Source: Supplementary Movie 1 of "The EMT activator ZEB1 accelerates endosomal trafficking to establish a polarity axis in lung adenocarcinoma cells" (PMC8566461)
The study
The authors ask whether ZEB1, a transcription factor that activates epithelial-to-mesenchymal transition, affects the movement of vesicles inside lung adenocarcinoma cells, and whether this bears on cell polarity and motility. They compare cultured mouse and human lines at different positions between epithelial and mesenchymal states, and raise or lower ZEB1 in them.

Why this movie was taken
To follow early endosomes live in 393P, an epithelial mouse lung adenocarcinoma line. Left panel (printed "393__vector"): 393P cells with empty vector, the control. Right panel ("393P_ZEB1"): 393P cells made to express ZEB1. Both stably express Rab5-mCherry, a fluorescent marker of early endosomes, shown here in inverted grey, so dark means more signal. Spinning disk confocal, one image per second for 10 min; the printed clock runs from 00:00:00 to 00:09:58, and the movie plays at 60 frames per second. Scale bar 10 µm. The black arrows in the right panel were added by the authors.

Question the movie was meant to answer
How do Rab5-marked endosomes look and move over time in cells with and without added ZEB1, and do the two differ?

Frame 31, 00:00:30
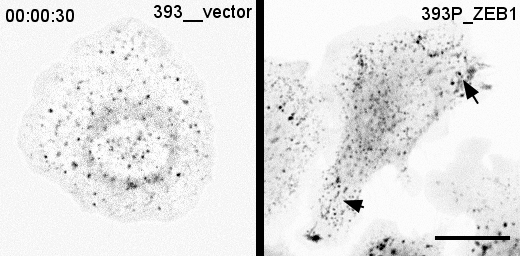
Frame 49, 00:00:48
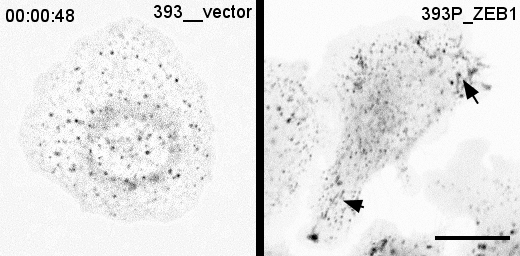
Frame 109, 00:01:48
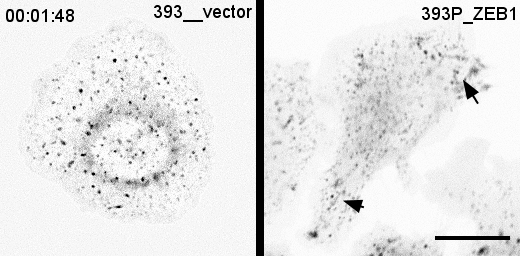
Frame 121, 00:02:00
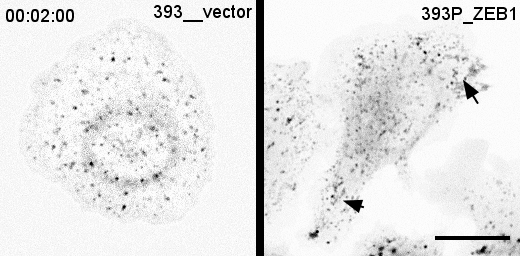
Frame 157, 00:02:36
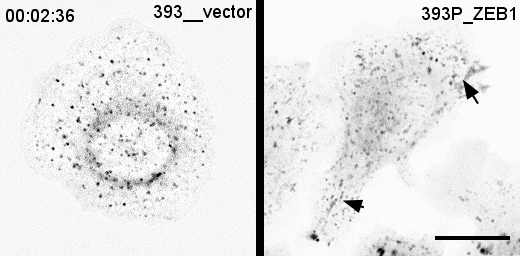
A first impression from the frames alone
Long Rab5 lines recur along the same process for minutes and at times form two roughly parallel rails. Seen: short lines at 00:00:48, a streak at 00:02:36 that survives refocusing at 00:03:00, and two partly beaded lines about 5 µm long at 00:04:00 to 00:04:16. These later bend and shift sideways, and lines are visible again from 00:05:46. Early endosomes are usually described as round bodies with brief tubules, so recurrence along the same path is worth explaining. Inference: endosomes loaded along stable microtubules, long-lived tubules, or the two side edges of the process seen as folds.

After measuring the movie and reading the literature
Recurring Rab5 lines in one narrow cell process
In the one narrow process of one lung cancer cell made to express ZEB1, thin lines about 2 to 4 micrometres long carrying an early-endosome marker appear, shift and disappear over ten minutes; the authors had already arrowed them as endosome tubules, and whether they are tubules or rows of vesicles is not settled.

Tests that would settle what these lines are, a membrane dye, a tubulin label and nocodazole, cannot be run on this movie, and the sample is one process in one ZEB1 cell. There is no matched vector process, and neither of the two other movies shows Rab5.

The observation holds in part. Rab5 endosomes are normally round with short tubules. In this process, ridges at least 2.1 µm long pass the 95% level of randomly scattered spots in 46 of 86 focused windows, most densely at frames 181-312 (19 of 22). They run along the process in 43 of 46 hits. They recur, shift sideways and fade; they are not one fixed track. Two rails 0.5-0.8 µm apart, about 4 µm long, appear at frames 231-262. The first reader's early streaks, at 00:00:48 and around 00:02:48 to 00:02:58, coincide with defocus that stretches spots across the cell and should carry little weight.

What they are is less certain. The best case for a membrane tubule is one curved line beneath a bright bead: its longest unbroken run was 3.5-3.9 µm in 4 of 4 windows at frames 289-298 and about 1.1 µm by 310. Focus softened meanwhile, but recovered by 322 without the line. Against this, the same spots laid in axis-parallel rows pass the detector in 49 and 68 of 200 trials, the detector misses 77 of 200 injected lines, and the curved line is brighter than both flanks at every point in only 2 of 9 windows at 274-298. The rails are beaded and could be vesicle rows. Beads mostly stay put or creep, so traffic along the lines is not shown. The side-edge explanation fails mid-shaft, where lines lie about 2 µm inside the left margin, but is open near the tip. Lines are not shaft-specific: about 63 of 204 ZEB1 cell-body blocks also pass, against 30 of 578 in the vector cell. With one cell of each, this says nothing about ZEB1.

I favour tubules at about 55%. Microtubule support, fission and a role for KIF13A are untested.

The authors had seen these structures: the movie description names 'tubular structures (arrows)' as early-endosome intermediates and signs of enhanced maturation, and one arrow points here. Fig. 3j,k and Supplementary Fig. 2e plot or show vesicle tracks, not tubules. Tubules of similar length, and tubules failing to detach, are known. What is left as new is a description of recurrence and pairing in one process. Since tubule fission precedes maturation elsewhere, slow fission is a possible alternative to the authors' reading, but nothing here measures it.

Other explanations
1. Rows of separate vesicles along a shared track, about 28%: for, beaded rails and the row simulations (49 and 68 of 200); against, the real shaft passes more often in its best focused period (19 of 22) and the curved line has long unbroken runs. Ordered rows with closer spacing were not simulated.
2. Plasma membrane ridges or adhesion folds lit by the marker, about 12%: for, the left line is only 7 px (0.9 µm) from the margin near the tip; against, mid-shaft lines do not follow the margins. No membrane marker.
3. The two side edges of the process, about 2%: contradicted mid-shaft, open at the tip.
4. Optical smear, about 3% as the whole cause: contributes at 46-70 and 165-180; some elongation (1.12-1.14) persists at 231-312. Hits in focus are as common (46 of 86) as out of focus (8 of 14), and a 12-14% stretch cannot make a 3.5 µm curve.

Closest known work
Nearest: PMC8566461 (source, opened), same structures arrowed and named tubular intermediates. Left as new: only the description that they recur for minutes, pair as rails, and that one shortened.
PMC6280653 (opened): KIF13A-positive recycling tubules in HeLa average about 3.0 µm; similar length, but marker KIF13A/Rab22A, not Rab5.
PMC9081326 (review, opened): KIF13A overexpression decorates long tubules reaching the cell cortex; not Rab5 or EMT.
PMC7156633 (opened): early-endosome tubulations that fail to detach during 5 min imaging in Kif5b-deficient dendritic cells or with nocodazole; similar persistence, opposite perturbation.
PMC3091875 (opened): tubule fission precedes endosome maturation; tubules there are a step before fission.
Abstracts only: PMC3753550, PMC5412567.

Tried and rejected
A check failed on a missing module, a check returned nothing (presumably timed out), a check crashed on an empty region; a check is the working detector and a check adds its positive control and row nulls. A check weakened my first reading: detector sensitivity is 123 of 200 and axis-parallel rows often pass. Along-line kymographs show no clear bead runs on the rails. Margin values at the profile window edge (-28, +28, +35) are unusable; margins at 46-70 were not used. Fixed-path contrast is high outside its time window when beads cross, so it is paired with images. My earlier 'under 10 s' loss was too tight: the shortening spans about 298-310. I first implied shaft specificity; the 31% rate in the ZEB1 cell body is against that. Searches found no report of paired Rab5 rails in a cell process; coverage is limited to titles and abstracts.

